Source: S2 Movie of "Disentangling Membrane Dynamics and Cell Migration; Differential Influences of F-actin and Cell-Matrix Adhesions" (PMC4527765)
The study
The authors film single, randomly migrating H1299 human lung cancer cells by confocal microscopy and use natural variation between cells and over time, without perturbations, to ask how adhesions and F-actin relate to cell migration and to membrane protrusion and retraction.

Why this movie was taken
It is a single-cell example to set beside the population data. Cells stably express EGFP-paxillin (green, marks cell-matrix adhesion complexes) and RubyRed-LifeAct (red, marks F-actin), on fibronectin-coated glass in serum-free medium. Left: the fluorescence image; the white track with circles shows the motion of the centroid of the followed cell. Other cells may be in view. Right: a plot of Cell Speed (µm/h) against Corrected Membrane Dynamics (µm², the area of protruding, retracting and short-lived regions, corrected for speed). Grey-scale dots appear to be all cell observations, with shades 1-5 probably speed quintiles; the coloured line is this cell's path, coloured by time. Images 5 min apart; no clock printed. Scale bar 10 µm.

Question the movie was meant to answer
How do the speed, membrane activity and appearance of one cell behave over time, and do they relate to each other as in the population?

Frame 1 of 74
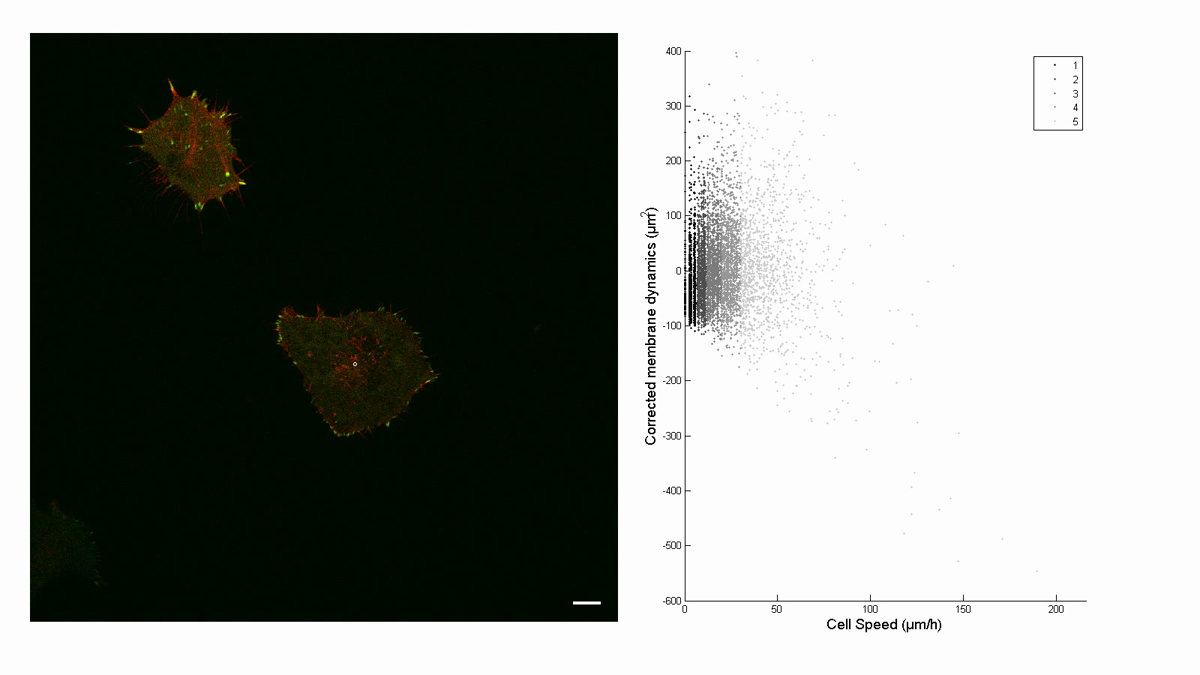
A migrating H1299 cell moves by coupling actin to the fibronectin beneath it. Actin polymerisation pushes the membrane outward, and integrin adhesions, where paxillin serves as a scaffold, anchor new protrusions and transmit actomyosin pull to the glass. Net movement requires protrusion on one side and adhesion release with retraction on the other; an edge that extends and withdraws in the same place costs activity but moves the cell nowhere. The experiment separates these by plotting centroid speed against the membrane activity left over once speed is accounted for. The population scatters widely around zero at low and moderate speeds, so equally slow cells can have quiet or restless edges.

The followed cell, marked at its centroid, is well spread and has no obvious front or rear. Small paxillin adhesions ring most of its margin, clustering at the corners, while LifeAct shows a thin edge rim, short spikes and a loose central meshwork, with few thick stress fibres. This suggests anchorage in several directions, though one frame cannot show whether it is moving. Its neighbour is smaller and spiky, with inward-curved edges strung between larger adhesions, suggesting tension; its long actin spikes could be filopodia or retraction fibres. No path is plotted yet.

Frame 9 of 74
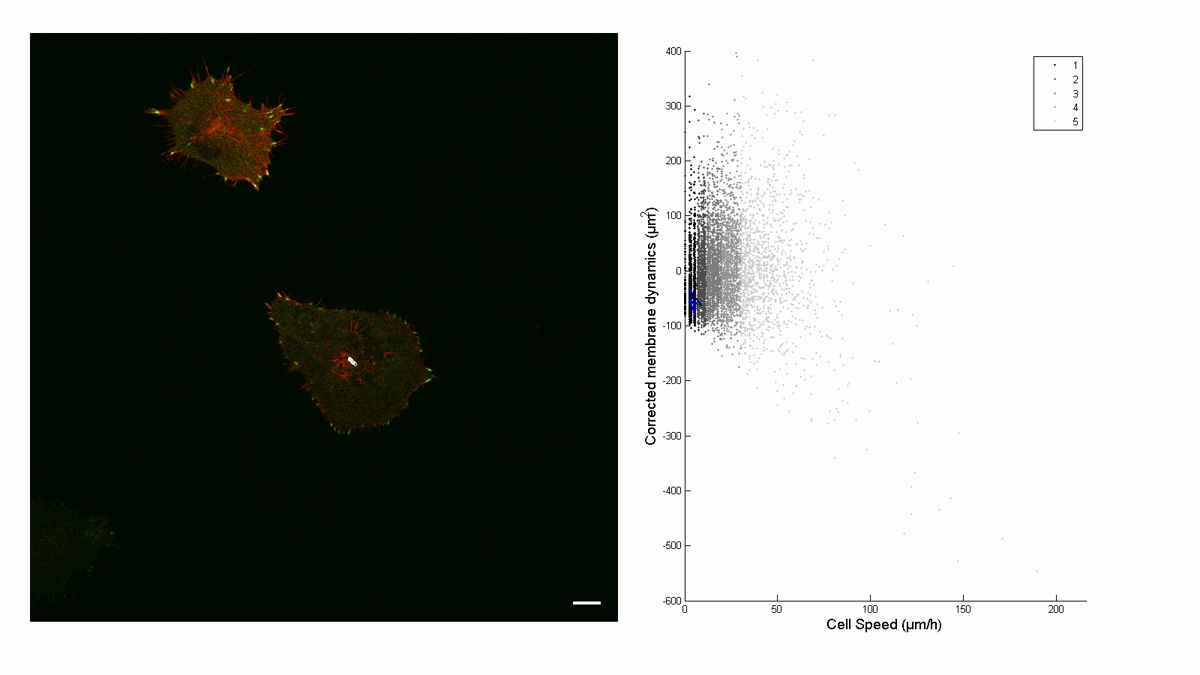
The followed cell is nearly stationary and its edge is quiet. Over 40 minutes its centroid creeps only 2-3 µm toward one corner, which extends into a spiky, paxillin-tipped point while the opposite corner draws in slightly. The rest of the margin keeps its ring of small adhesions. Its path stays near 5 µm/h and below zero, so its membrane is less active than its speed predicts. Distributed anchorage probably balances traction in several directions, although weak protrusive drive would also fit; LifeAct shows only spikes at that corner and no broad sheet.

The neighbour shows what stronger protrusion looks like. LifeAct-rich ruffles or lobes flare at successive sites along one side, some settling into adhesion-bearing edge within minutes, and the cell body shifts about 10 µm that way. Where its lower edge withdrew, thin actin strands stayed behind, so at least some of its spikes are retraction fibres.

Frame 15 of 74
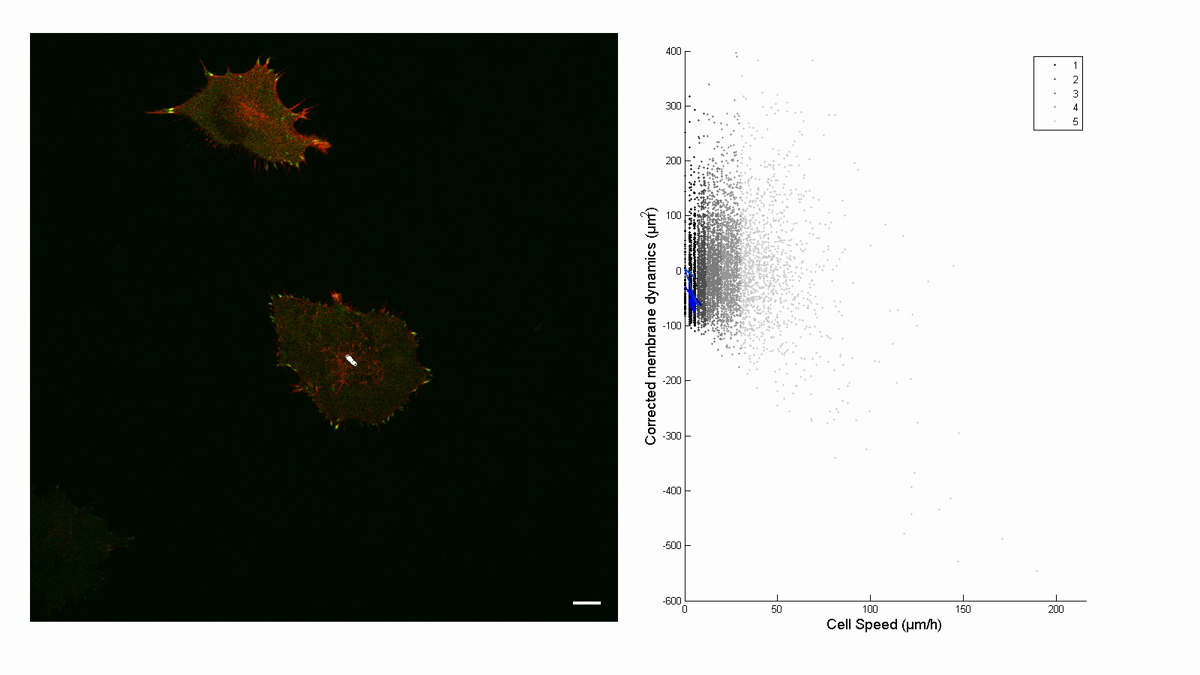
The followed cell stays anchored for most of these 30 minutes, then its edge becomes more active without carrying the body anywhere. In the last 5 minutes a compact LifeAct-rich protrusion appears beside the spiky corner and the nearby flank bulges outward with short spikes, while the bottom margin draws in slightly. The centroid barely shifts, and the path rises from about −60 to near zero as speed falls below 5 µm/h: more membrane activity than before at no gain in speed. Local actin assembly has probably been switched on at separate sites, pushing in competing directions; whether either will gain adhesions and persist is not yet clear.

The neighbour shows a more effective arrangement. Its body moves about 10 µm away from one paxillin-rich adhesion, which slips only 4-5 µm after it, so the membrane there is drawn into a tapered tail, while a LifeAct-rich lobe extends from the opposite end. The lag suggests that the rear adhesion is resisting contractile pull by sliding under load, and has not yet released.

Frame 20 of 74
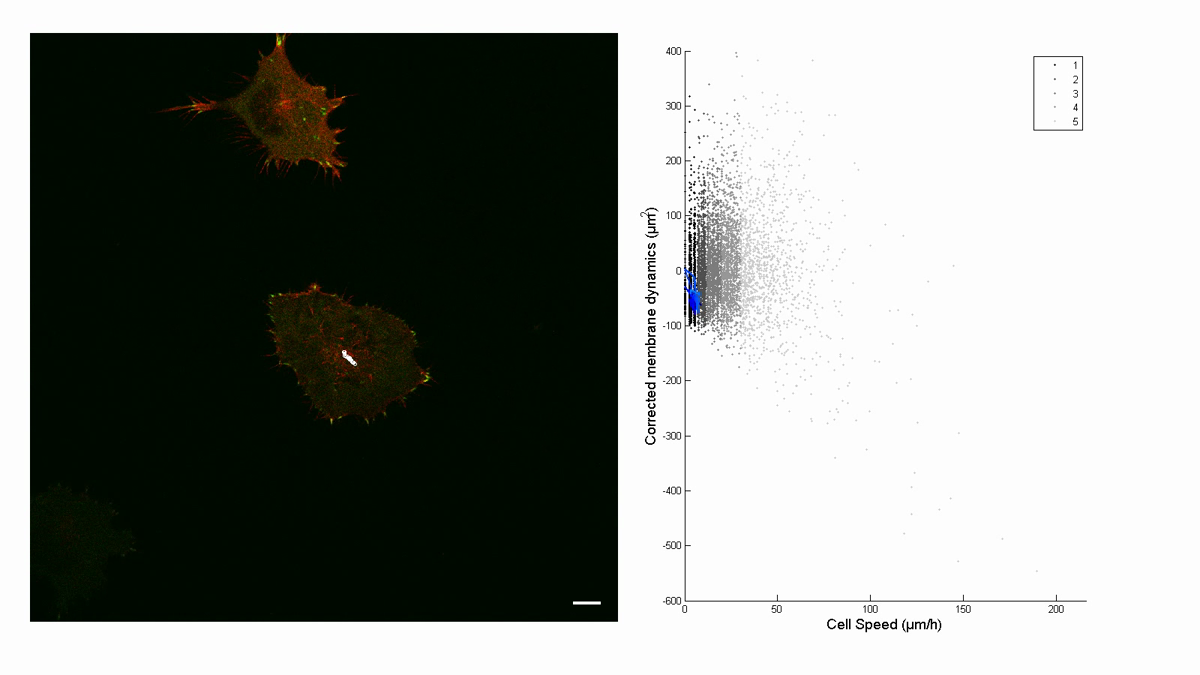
The followed cell's compact actin protrusion failed to hold. It withdrew within 5 minutes, gave way to a thin LifeAct spike, and left only a low bump with a small actin-rich tip. No large paxillin adhesion formed there, so it probably never gained a grip strong enough to become a front. The top margin still edges forward while the bottom draws in, carrying the centroid another 1-2 µm in its original direction. The path drops back to about −50 at around 5 µm/h, so the earlier rise was a brief burst.

The neighbour is shifting its protrusive effort. Its side lobe breaks up into spikes, and a LifeAct-rich extension with paxillin near its tip rapidly reaches beyond the field. Meanwhile the body moves on by roughly 10 µm. The tail's paxillin patch keeps sliding after it, by about 6 µm in 20 minutes, and dims, with actin strands trailing behind. The steady pace favours a rear adhesion that slides and weakens under tension over one that releases cleanly.

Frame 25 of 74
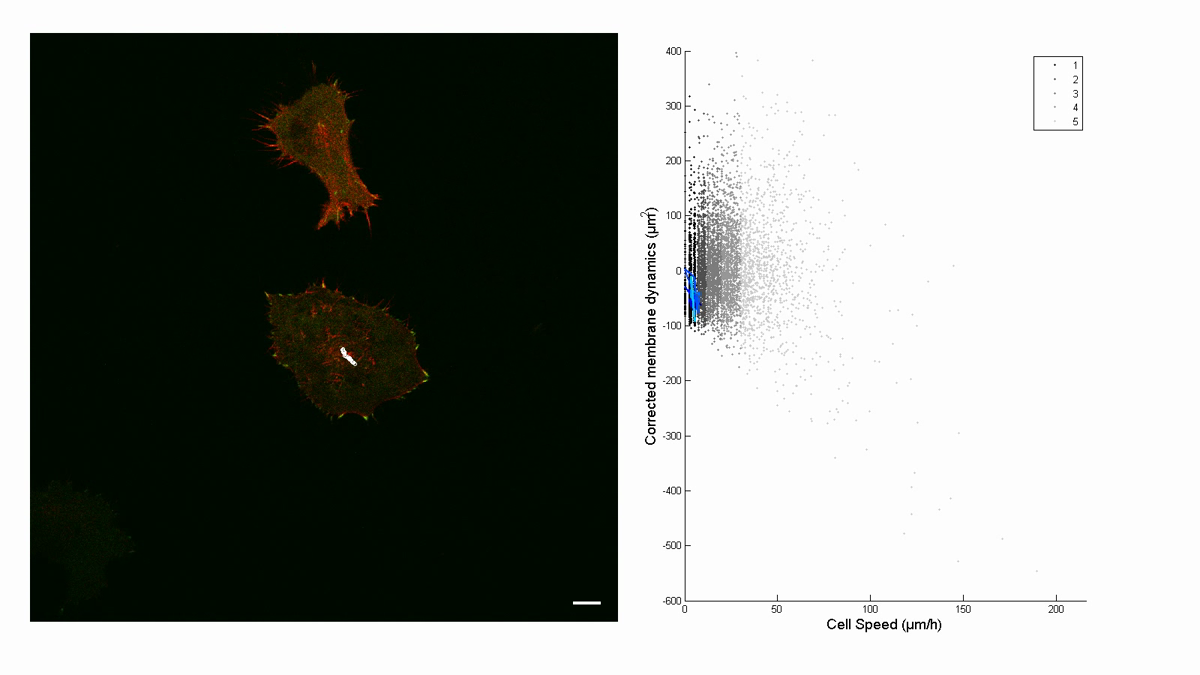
The neighbour repolarises by giving up its old attachments and building a front elsewhere. Its tail holds for about 10 minutes, then disappears within one 5-minute interval, leaving a smooth flank, so the rear adhesion has probably now released. A LifeAct-rich lobe appears on the side facing the followed cell in that same interval. Release may have freed tension or actin for this lobe, but 5-minute sampling cannot show which came first. Over the next 10 minutes the lobe advances, while the paxillin-tipped extension at the opposite end withdraws and becomes a spiky rear. The body shifts about 15 µm, so that extension's grip did not make it a lasting front.

The followed cell stays put. Its marginal paxillin adhesions largely persist, and the small actin-rich bump subsides into the edge. Its path stays at or below zero but is not steady: it dips once to about −90 near 5 µm/h, among the quietest edges for that speed, and rebounds to about −10. Stable anchorage with little protrusive drive fits best; central LifeAct structures remain, so actin is not simply lacking.

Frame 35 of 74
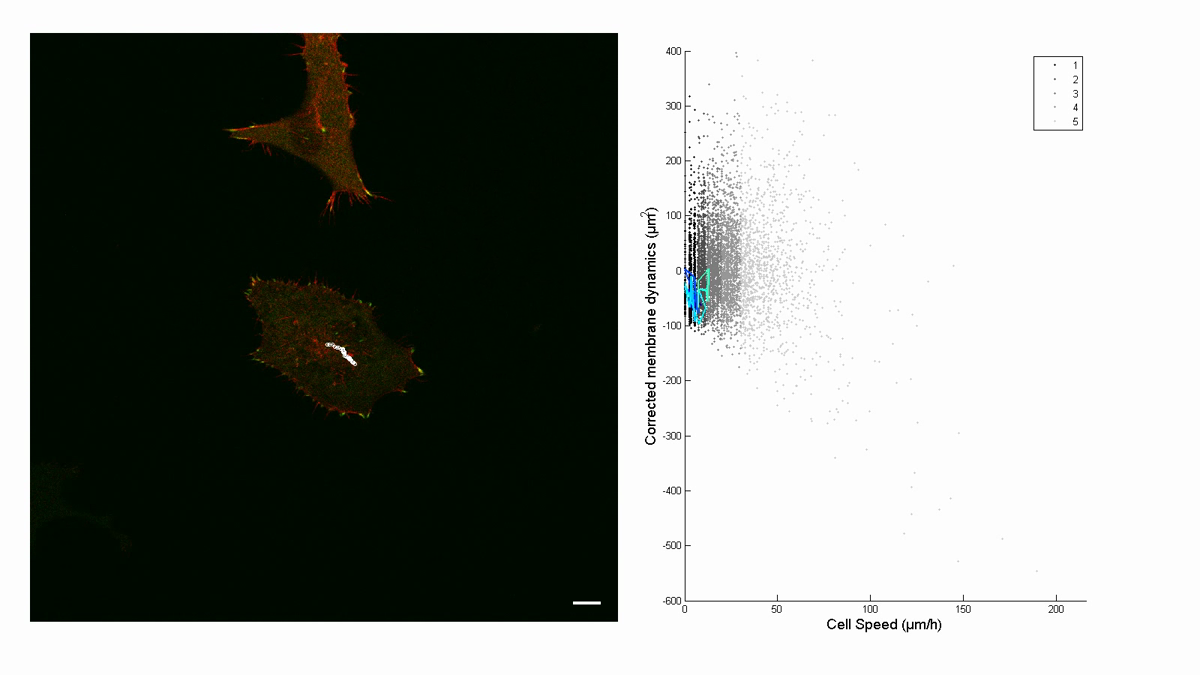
The followed cell is starting to turn one corner into a front. After a quiet first 15 minutes, the corner that had been leading slowly draws out into a LifeAct- and paxillin-rich point, then broadens as the flank beside it moves outward with many small adhesions. On the far side, the margin hollows between persisting adhesions, and the paxillin-rich tip yields only slightly. Forward grip with mostly delayed rear release would explain a modest shift: the centroid bends toward the new front by about 6 µm. Speed peaks near 12 µm/h, while corrected membrane activity swings between about −90 and zero, so faster movement has not required excess edge activity.

The neighbour's lobe facing the followed cell stalls and withdraws into a spiky, adhesion-bearing tail, so the repolarisation I described was transient. LifeAct-rich protrusions arise at its opposite end and side; the body elongates away, while the side protrusion retracts, regrows, then thins into a paxillin-tipped arm. Competing fronts probably pull against each other.

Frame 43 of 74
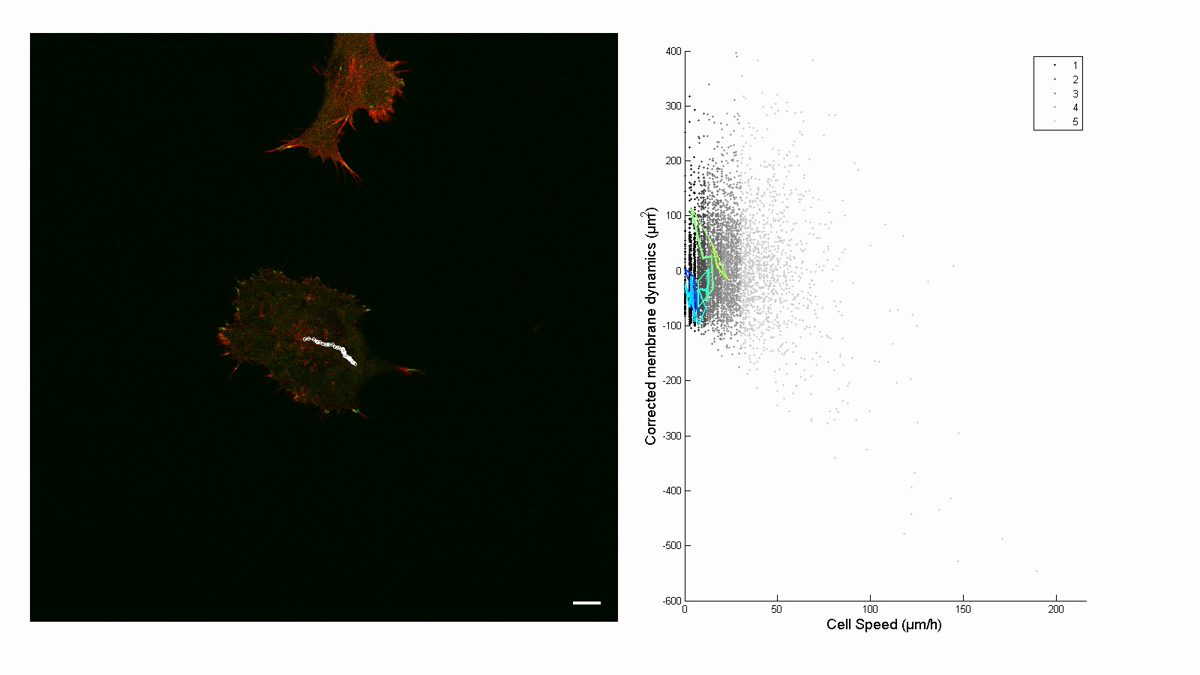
The followed cell has now polarised: its new front keeps advancing while its old far corner becomes a tail. LifeAct-rich spikes and many small paxillin adhesions spread along the leading margin, carrying the centroid about 9 µm in 40 minutes. Opposite, the tip slips only about 4 µm as the membrane beside it withdraws faster, leaving a thin, LifeAct-rich strand; its paxillin signal falls to about half. The rear adhesions have probably weakened enough for contraction to pull the body away, though the tip has not let go. A small actin-rich protrusion on the trailing flank lasts only minutes.

The path starts at about 15 µm/h with corrected activity near or below zero, so ordered movement is already under way. It then jumps to about +110 at 3 µm/h, around the time the flank protrusion comes and goes, before returning to 14-22 µm/h at about −15 to +55. Restless reshaping thus interrupts movement, perhaps while front and rear are being re-established.

The neighbour first loses its side arm and shrinks to a blunt end, then LifeAct-rich ruffles flare there, new arms form and a side lobe grows, so its fronts remain unstable.

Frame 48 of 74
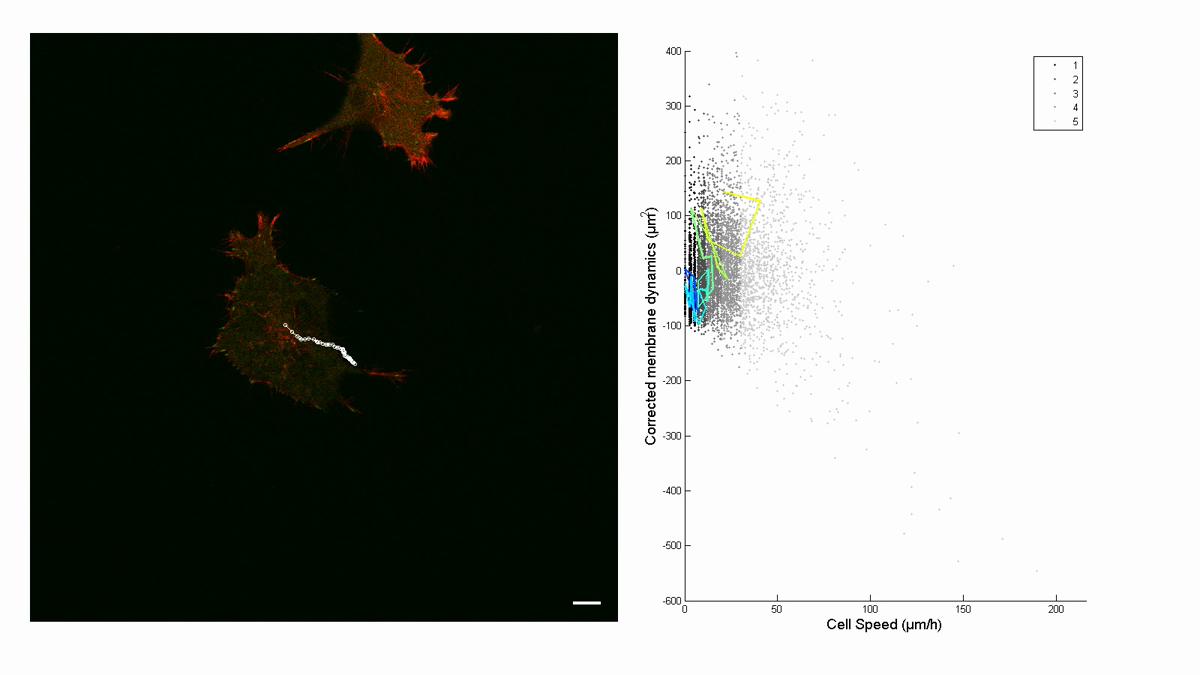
The followed cell is turning by building a second front, while its earlier leading margin nearly stalls. LifeAct-rich spikes first cluster on the side facing the neighbour. Within 10-15 minutes they become a lobe that widens, forks and reaches about 15-20 µm beyond the old edge, carrying only small paxillin spots. Actin assembly is probably driving this extension before large adhesions can mature, so its grip is still untested.

The trailing flank withdraws too, leaving a thin strand at its former adhesive corner, while the tail persists and its tip slips only 4-5 µm. The centroid bends toward the lobe, mostly in the last 10 minutes, partly because new area there shifts it. Corrected activity first returns to about +110 at 8 µm/h as the spikes form. Speed then rises to about 40 µm/h with activity near +130, so excess reshaping now accompanies fast movement, whereas the earlier spike came as the cell slowed.

The neighbour resolves its competing arms: one withdraws, the other thins into a long tail, and LifeAct-rich lobes flare on the opposite side as the body shifts that way.

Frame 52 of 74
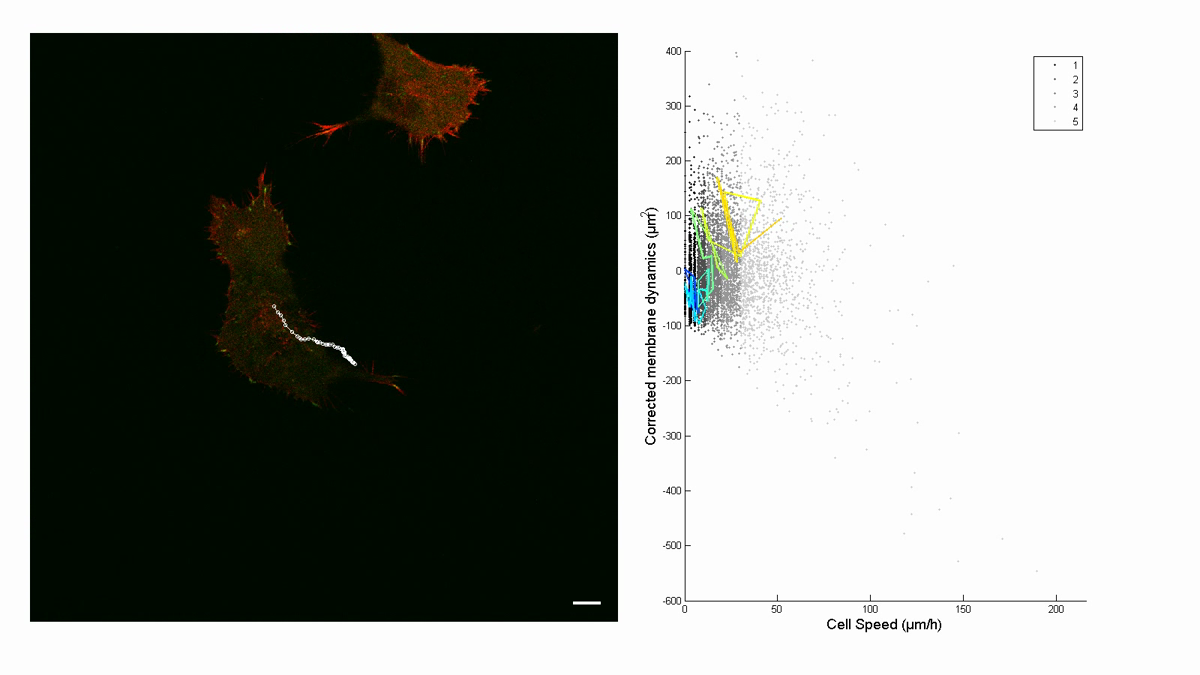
The followed cell's second lobe is consolidating into a front, which begins to answer whether it could grip. The gap between its forks fills within 5 minutes, and brighter, partly elongated paxillin adhesions appear near its tip. The lobe then widens and advances about 7 µm, sending a LifeAct-rich spike further still. Some adhesions have probably matured enough to resist actin flow and carry traction. The adhesive corner on the trailing flank holds, then disappears as that side draws in, leaving the cell narrow. The tail tip and bottom margin barely yield, so the cell advances partly by stretching.

The centroid moves about 8 µm. Corrected activity swings from about +20 to +170 at 20-30 µm/h, then reaches about +95 as speed jumps to 50 µm/h. Fast movement remains mixed with extra reshaping.

The neighbour's tail holds for 15 minutes while its neck thins. Its bright LifeAct tip then draws in by some 6-10 µm to a frayed stub, but a faint strand still marks most of the former length and the paxillin patch inside shifts only about 3 µm. The rear grip has therefore slipped or reorganised under tension, not released.

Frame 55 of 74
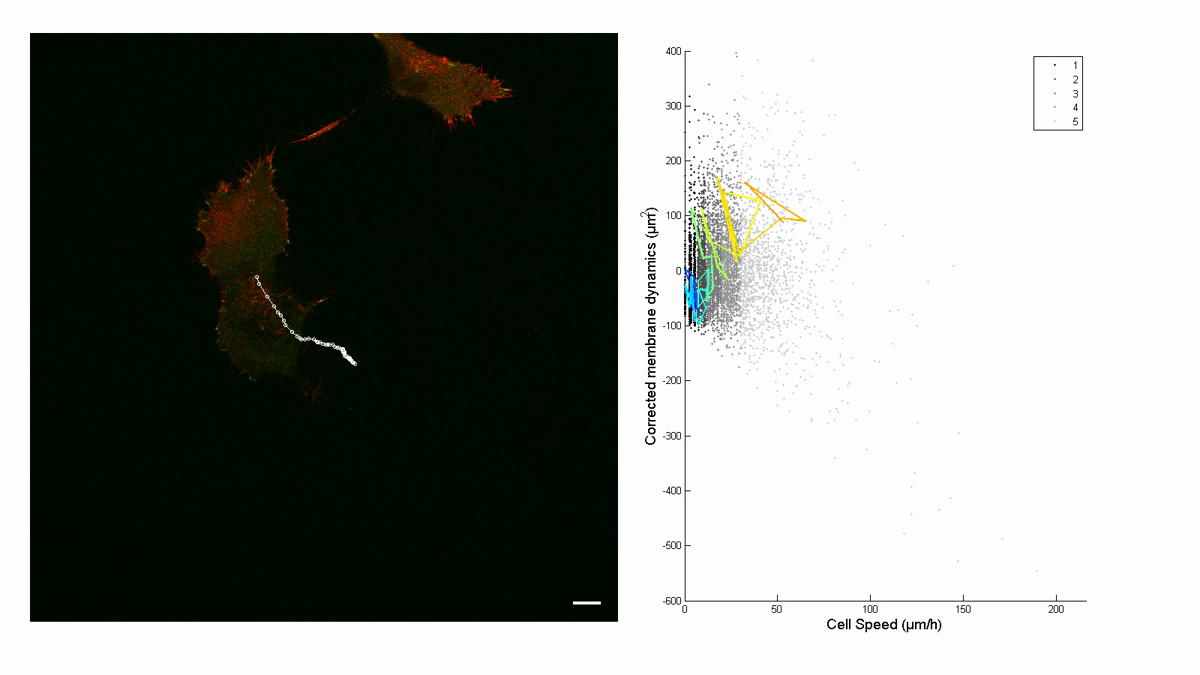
The followed cell completes the rear release it had been putting off. The tail's neck thins while its paxillin-bearing tip stays put; 5 minutes later the tail has collapsed, leaving only faint actin strands as the lower margin draws in. Contractile tension has probably overcome the weakened rear adhesions. In that interval the centroid takes its largest step yet, although losing tail area adds to it. The front widens as LifeAct spreads through it and edge adhesions persist, then nearly stalls. A trailing-flank corner stretches into a thin, paxillin-tipped strand, so resistance now comes from a new site.

The centroid moves about 12 µm. Speed peaks near 65 µm/h with corrected activity around +95, falls to about 32 while activity rises to +160, then returns towards 50. Fast movement still carries excess reshaping.

The neighbour's stub lengthens again within 5 minutes: LifeAct-rich spikes extend it several micrometres towards the followed cell, then it stays in place with its paxillin patch while the link to the departing body thins almost to nothing. It therefore still has grip. The followed cell's leading spikes come within about 5 µm of it.

